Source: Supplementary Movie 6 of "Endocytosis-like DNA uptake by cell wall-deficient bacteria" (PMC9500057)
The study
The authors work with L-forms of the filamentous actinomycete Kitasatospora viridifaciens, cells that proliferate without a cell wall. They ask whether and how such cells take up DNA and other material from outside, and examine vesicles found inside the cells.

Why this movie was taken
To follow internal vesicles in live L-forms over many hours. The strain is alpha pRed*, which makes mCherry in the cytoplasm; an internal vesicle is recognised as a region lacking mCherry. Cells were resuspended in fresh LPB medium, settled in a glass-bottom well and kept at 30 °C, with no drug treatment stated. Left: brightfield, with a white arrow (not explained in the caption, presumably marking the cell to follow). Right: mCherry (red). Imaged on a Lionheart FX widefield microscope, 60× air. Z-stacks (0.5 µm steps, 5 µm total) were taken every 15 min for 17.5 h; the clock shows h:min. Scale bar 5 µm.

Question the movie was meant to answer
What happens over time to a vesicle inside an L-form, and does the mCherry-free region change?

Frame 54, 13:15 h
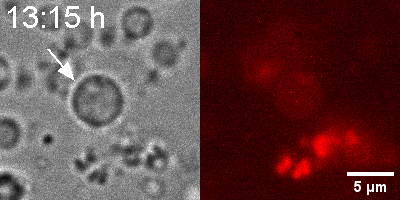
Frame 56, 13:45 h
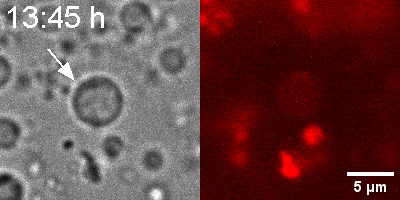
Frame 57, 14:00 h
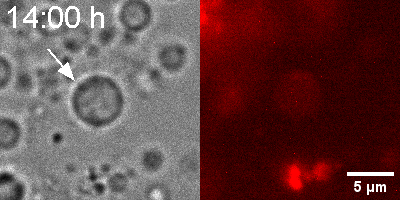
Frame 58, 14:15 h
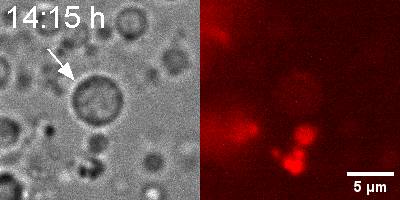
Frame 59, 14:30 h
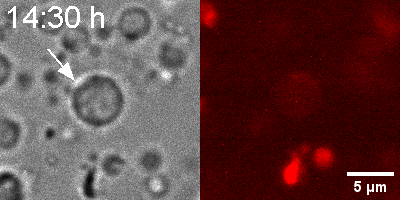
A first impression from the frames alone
A long-lived internal vesicle is lost within one 15-min interval and the cell stays intact. Seen: the pale lumen is faint but traceable at 13:30. At 13:45 darker cytoplasm occupies its site, the interior pattern has changed, and the lumen has not returned by 17:30. The cell outline stays smooth at about 5.5 µm. Inference: the vesicle membrane ruptured, or it fused with the cell membrane. Only rupture inward would give engulfed material access to the cytoplasm. Widefield mCherry is too faint here to show where the contents went.

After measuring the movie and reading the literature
Bacterial vesicles vanish; one seems to open outward
A fluid-filled bubble inside a wall-less bacterium disappears within 15 minutes, as its authors reported, and in one of four such events in their movies an open notch in the cell edge suggests that the bubble emptied to the outside.

These wall-less bacteria carry internal vesicles of engulfed medium. The question is whether the followed vesicle vanishes between 13:30 and 13:45, and where its contents go.

What cannot be decided comes first. No dye marks the vesicle fluid, one plane is supplied and frames are 15 min apart, so the direction of release is not shown in Movie 6.

The loss is real. Site brightness falls 27 grey levels between frames 55 and 56, the largest step in the movie, about five times the usual scatter, and it does not return. The cell stays round at about 5.5 µm. The reader missed a prelude: the lumen shrinks for hours and is weaker from about 12:30.

The event is not new. The movie description gives the same interval; the text reports three disruptions, each within 15 min, with other Z-heights checked, and infers release into the cytoplasm. Fig. 5 draws this as unknown process.

The reader left open inward rupture or fusion with the cell membrane. Across three movies I counted four losses. In one, an unmarked cell in Movie 7, a notch about 0.4 µm deep replaces the vesicle at 16:30 and flattens over the next hour. A second edge method confirmed it (site +0.1 to +0.4 px before, -3.9 and -3.4 px in frames 7-8). In a clean comparison cell, dents this deep occurred in 1 of 65 frames; two other cells were unsuitable for the method. I read the notch as a vesicle opened to the medium. In another, the arrowed Movie 7 cell, radius falls from 26.5 to 24.5 px as the vesicle goes, though only one frame follows and the loss matches the vesicle only if its dark rim is counted. Movie 5 also shrinks, but was shrinking already. Movie 6 is undecided: a small edge change, no halo change, and no dent once remeasured.

One result counts against outward emptying: the notched cell ends no smaller than it began. Its lumen was small, so the expected change is also small, but this remains unproven.

I put outward opening of at least one of the four at 0.55, and of the Movie 6 vesicle at 0.35, level with the authors' inward reading. Seen: loss, one notch, one clear shrinkage. Untested: fluid leaving, membrane fusion, cause. The claim covers these cells only; DNA uptake rests on separate data.

The nearest other paper opened describes vesicle or cell rupture releasing daughter cells from Gram-positive protocells. What remains new is one notch and one shrinking cell. The z-stacks of Movie 7 at 16:15 to 16:45 should be checked first.

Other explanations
1. Inward rupture into the cytoplasm (the authors' reading): 0.35 for Movie 6, about 0.25 as the route in all four events. For: cell intact, small size change in Movie 6, no lasting shrinkage of the notched Movie 7 cell. Against: does not predict the notch, or the about 20% volume loss of the arrowed Movie 7 cell.
2. Movement out of the displayed plane, or focus change: 0.1. For: brightfield contrast depends on focus; one plane supplied; Movie 6 halo unmoved. Against: the authors imaged other Z heights; loss lasts 15 frames in Movie 6. In Movie 7 the loss of the arrowed cell has only one frame after it, so movement is less well excluded there.
3. Slow fluid loss, with the last step only crossing visibility: 0.2 for Movie 6. For: lumen shrinks for hours. Against: the last step is about 5 SD and the largest in the movie.
4. A bulging compartment pinched off whole, or an independent dent or debris at the cell edge: 0.1. For: FIB-SEM shows protruding vesicles (Fig. 4i-q and Supplementary Fig. 7); debris drifts through the field. Against: no detached sphere seen, and the notch lies exactly where the vesicle was.
5. Bleaching or display scaling: excluded for the brightfield loss.

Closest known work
PMC9500057 (source; opened) is nearest: same event, same time, read as inward release. What is left as new is only the open notch in the unmarked Movie 7 cell (1 cell) and the shrinkage of the arrowed Movie 7 cell (1 cell).
PMC10963365 (Gram-positive protocells; passages opened): hollow vesicles form by endocytosis-like invagination, and daughter cells in them are released to the medium by "rupture of the cell or vesicle membrane". Same: internal vesicles opening to the medium. Differs: daughter cells, late growth stage, no healing of the parent described in the passages read.
PMC5123018 and PMC3368840 (Listeria L-forms; passages opened): vesicles holding extracellular fluid, and release when the mother cell bursts or collapses; here the cell survives.
PMC7264237 (protoplast and spheroplast vacuoles; passages opened): plasma-membrane vacuole outlasting cell collapse; no outward emptying in the passages read.
PMC6023832 (pancreatic cells; abstract only): endocytic vacuoles may rupture inside or be exocytosed.

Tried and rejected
MCherry in Movie 6: too faint. mCherry in Movie 7: total rose from 30,596 to 42,516 across the event with uneven background glow, unusable. Movie 5 mCherry total: -6% in one region, -1% in another, with 1.8% of pixels saturated after the event. Movie 5 brightfield radius step of -0.42 px is the largest but not far from later steps of -0.25 to -0.3. Half-maximum lumen area after frame 55 is meaningless. First Movie 6 circle fit (-0.42 px) fell to -0.26 px without the arrow angles. Movie 7 halo at frame 11 was contaminated by the neighbour in a check and refitted in a check. In a check the edge finder locked on the lumen in frames 2, 3 and 5 (-9 px), so the notch was remeasured in a check.
Control for the notch: the Movie 6 cell outside the arrow sector shows a dent of -20% of radius or deeper in 1 of 65 frames (frame 9) and -8% or deeper in 4 of 65; the notched cell reaches -25% and -23%. The same control failed on two cells: the right-hand Movie 7 cell (-6 to -36% in all frames) and the Movie 5 cell (-10 to -33% in all 16 frames), where the threshold does not follow the edge. So the measure is valid only on well-contrasted cells. The arrowed Movie 7 cell reads -17.7% at frame 11 against -9.8% at worst before; not used. A check failed on an import and was rerun as a check.

